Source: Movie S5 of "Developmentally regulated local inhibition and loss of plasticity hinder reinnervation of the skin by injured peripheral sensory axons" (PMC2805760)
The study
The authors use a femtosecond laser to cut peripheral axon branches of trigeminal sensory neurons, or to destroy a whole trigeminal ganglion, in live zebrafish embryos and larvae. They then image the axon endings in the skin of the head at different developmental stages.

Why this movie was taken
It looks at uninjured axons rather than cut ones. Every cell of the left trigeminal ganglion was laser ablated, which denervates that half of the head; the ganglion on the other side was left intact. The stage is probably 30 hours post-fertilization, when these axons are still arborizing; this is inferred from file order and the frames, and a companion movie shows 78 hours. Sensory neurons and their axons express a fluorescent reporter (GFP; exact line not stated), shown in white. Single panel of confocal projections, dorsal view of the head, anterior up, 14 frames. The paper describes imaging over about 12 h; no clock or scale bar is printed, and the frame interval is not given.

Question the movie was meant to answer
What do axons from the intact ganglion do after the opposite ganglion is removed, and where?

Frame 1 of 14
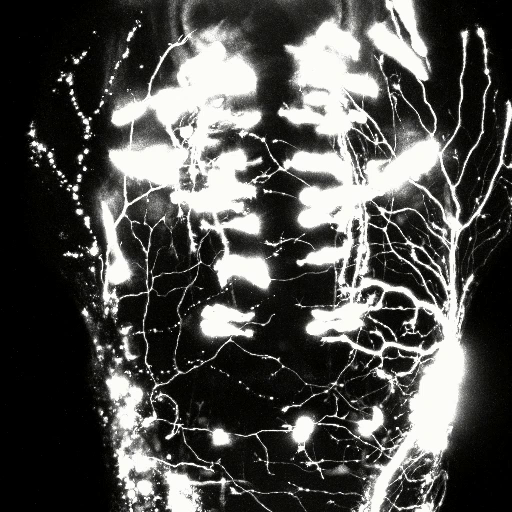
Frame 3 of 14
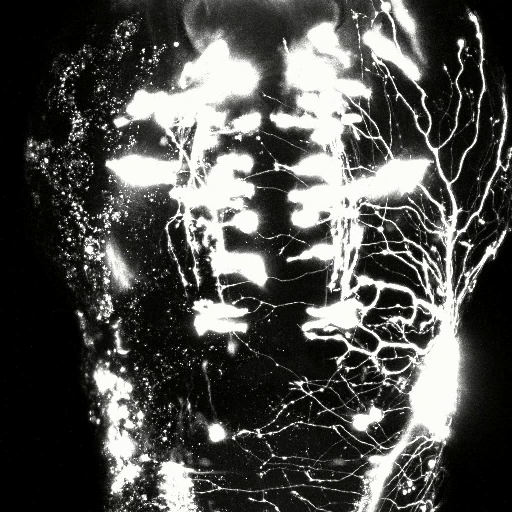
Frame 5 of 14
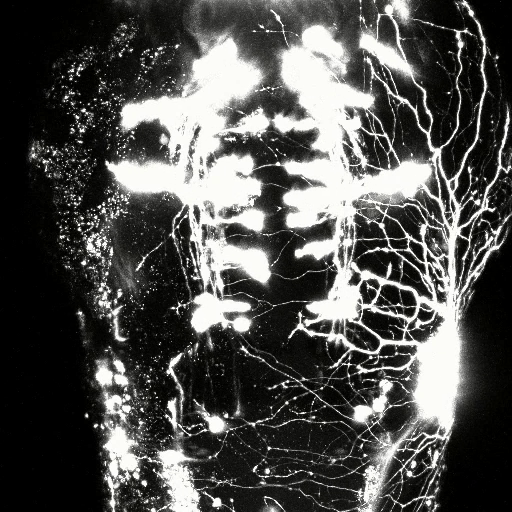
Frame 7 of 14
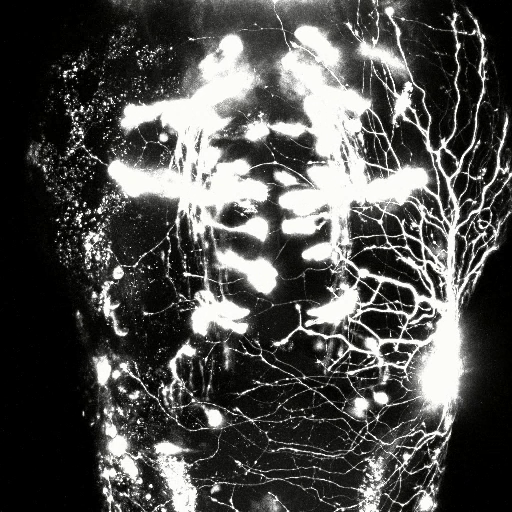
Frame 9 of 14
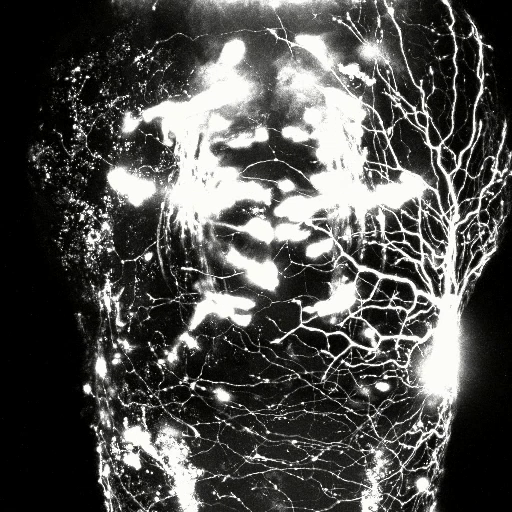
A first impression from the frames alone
A thin midline crossing with a persistent node thickens into an arched trunk that forks on the left. In frame 1 a branched fibre has a node near the midline. By frame 2 the arm leading forward and left has broken into beads, while the node and its right-hand fibre remain. A thin process then spans leftward from about the same place. It brightens through frames 5-9 and by frames 10-14 is a robust arch with forked left ends, still kinked at the node. The notes do not describe this route. Inference: a former meeting point between left and right axons may have become the site where a right axon was released, and one early crossing may then be consolidated as a parent trunk. A brain commissure at another depth is the main alternative.

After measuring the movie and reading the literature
Surviving skin axon had forked early, not late
In one zebrafish embryo, a nerve fibre that seems to thicken and fork across the head after the opposite nerve centre is destroyed had already crossed and forked by about one hour, showed no measurable thickening, and looked new because bright brain cells had been hiding its far end.

When the left trigeminal ganglion is destroyed at about 30 hpf, right-side axons invade the emptied skin. The first reader saw one fibre start at a midline node, thicken into an arch and fork on the left, and proposed a former left-right contact as a release site. The tests that would settle that (two colours, a z-stack, more embryos) cannot be run here. Everything below is one arch in one embryo.

The node and arch are real, in 14 of 14 frames. In frame 1 three arms meet at the node. By frame 2 the anterior arm has lost its part beyond a bead, but a thin thread still joins bead and node at the end.

Two parts of the story fail. First, the arch's left limb does not thicken: width and signal fall modestly over 13 measurable frames (Spearman -0.65 and -0.80). The fibre is near the resolution limit, and the right limb, measured in 9 frames, brightens transiently, so small changes remain possible. Second, the left forks are not late. Figure 3A, labelled 1 h, is the same embryo with most brain clusters left out; three landmarks fit frame 2 to 0.9 px but neighbouring frames only to 12-13 px. There the arch already forks about 40 um left of the node, with tips at about 68 um. In the movie that fork position is almost entirely saturated through frame 9 and clears mainly in frames 11-14. One tip position is only partly saturated in frames 2-5, so masking is not complete, and the late fork was not traced to the early one. A second and third crossing also join the arch.

A brain commissure is unlikely: the arch is in the figure's projection lacking most brain clusters, and the node drifts with the skin arbor rather than the brain.

Most likely (about 0.75) this is a right-ganglion skin axon that had crossed early, kept one branch and thinned another. That it crossed before ablation is inferred from the limb visible in frame 1 and from reported growth of 5.7 um/h/tip. That the node is one axon's branch point is inferred from the persistent thread, since severed axons clear within three hours (Fig. 1). Cause and ownership are untested.

The 78 hpf movie shows no comparable node. The paper reports this invasion and pictures this very arch; contact followed by retraction is known for such axons. Nothing new is established, beyond a caution that bright brain clusters can make an old fork look new.

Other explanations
1. Former left-right contact released a right axon, about 0.13. FOR: the anterior arm loses its far part between frames 1 and 2, when left axons break up. AGAINST: the node-to-bead thread persists to frame 14; a left limb exists in frame 1; forks are far left by Fig. 3A. Contact at the bead rather than the node is possible. One event, one colour: enrichment cannot be tested.
2. Early crossing consolidated into a thicker trunk, about 0.07. AGAINST: left-limb width and signal fall. FOR: right-limb signal higher in frames 9, 10 and 12 than in frame 1; sub-resolution change possible.
3. Brain commissure, about 0.03. AGAINST: visible in the Fig. 3A and A' projections lacking most brain clusters; drifts with skin. No z-stack to settle it.
4. The frame-2 limb is a new process replacing the frame-1 tuft: an alternative about timing only; would need unusually fast growth to reach the Fig. 3A tips.

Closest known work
Nearest: PMC2805760 (opened), same embryo, pictures this arch and reports uninjured contralateral axons invading denervated skin; does not discuss the fibre. PMC9596160 (passages opened): wild-type zebrafish sensory axons usually retract after self or non-self contact; no ablation. PMC12114523 (passages opened): axon calibre varies within minutes, so small width changes are ordinary. PMC2726581 (passages opened): methods only. Sagasti et al. 2005 is cited by these but was not found or read. Left as new: nothing established; only that the full projection hides early forks in this movie.

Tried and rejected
Node-centred vertical profiles were contaminated by saturated clusters and other fibres. Path-traced calibre replaced them; left-limb frame 14 failed, and the right limb was not measured in frames 2-6. My first statement that calibre was roughly constant was corrected: it declines. My first statement that the forks unmask around frames 9-10 was narrowed: the mapped fork position clears mainly in frames 11-14. No adjacent frames are identical (mean difference 28-37). Frame means are stable (78-83) and median background rises from 26 to 42, so local background was subtracted; a rising background or defocus could contribute to the decline.

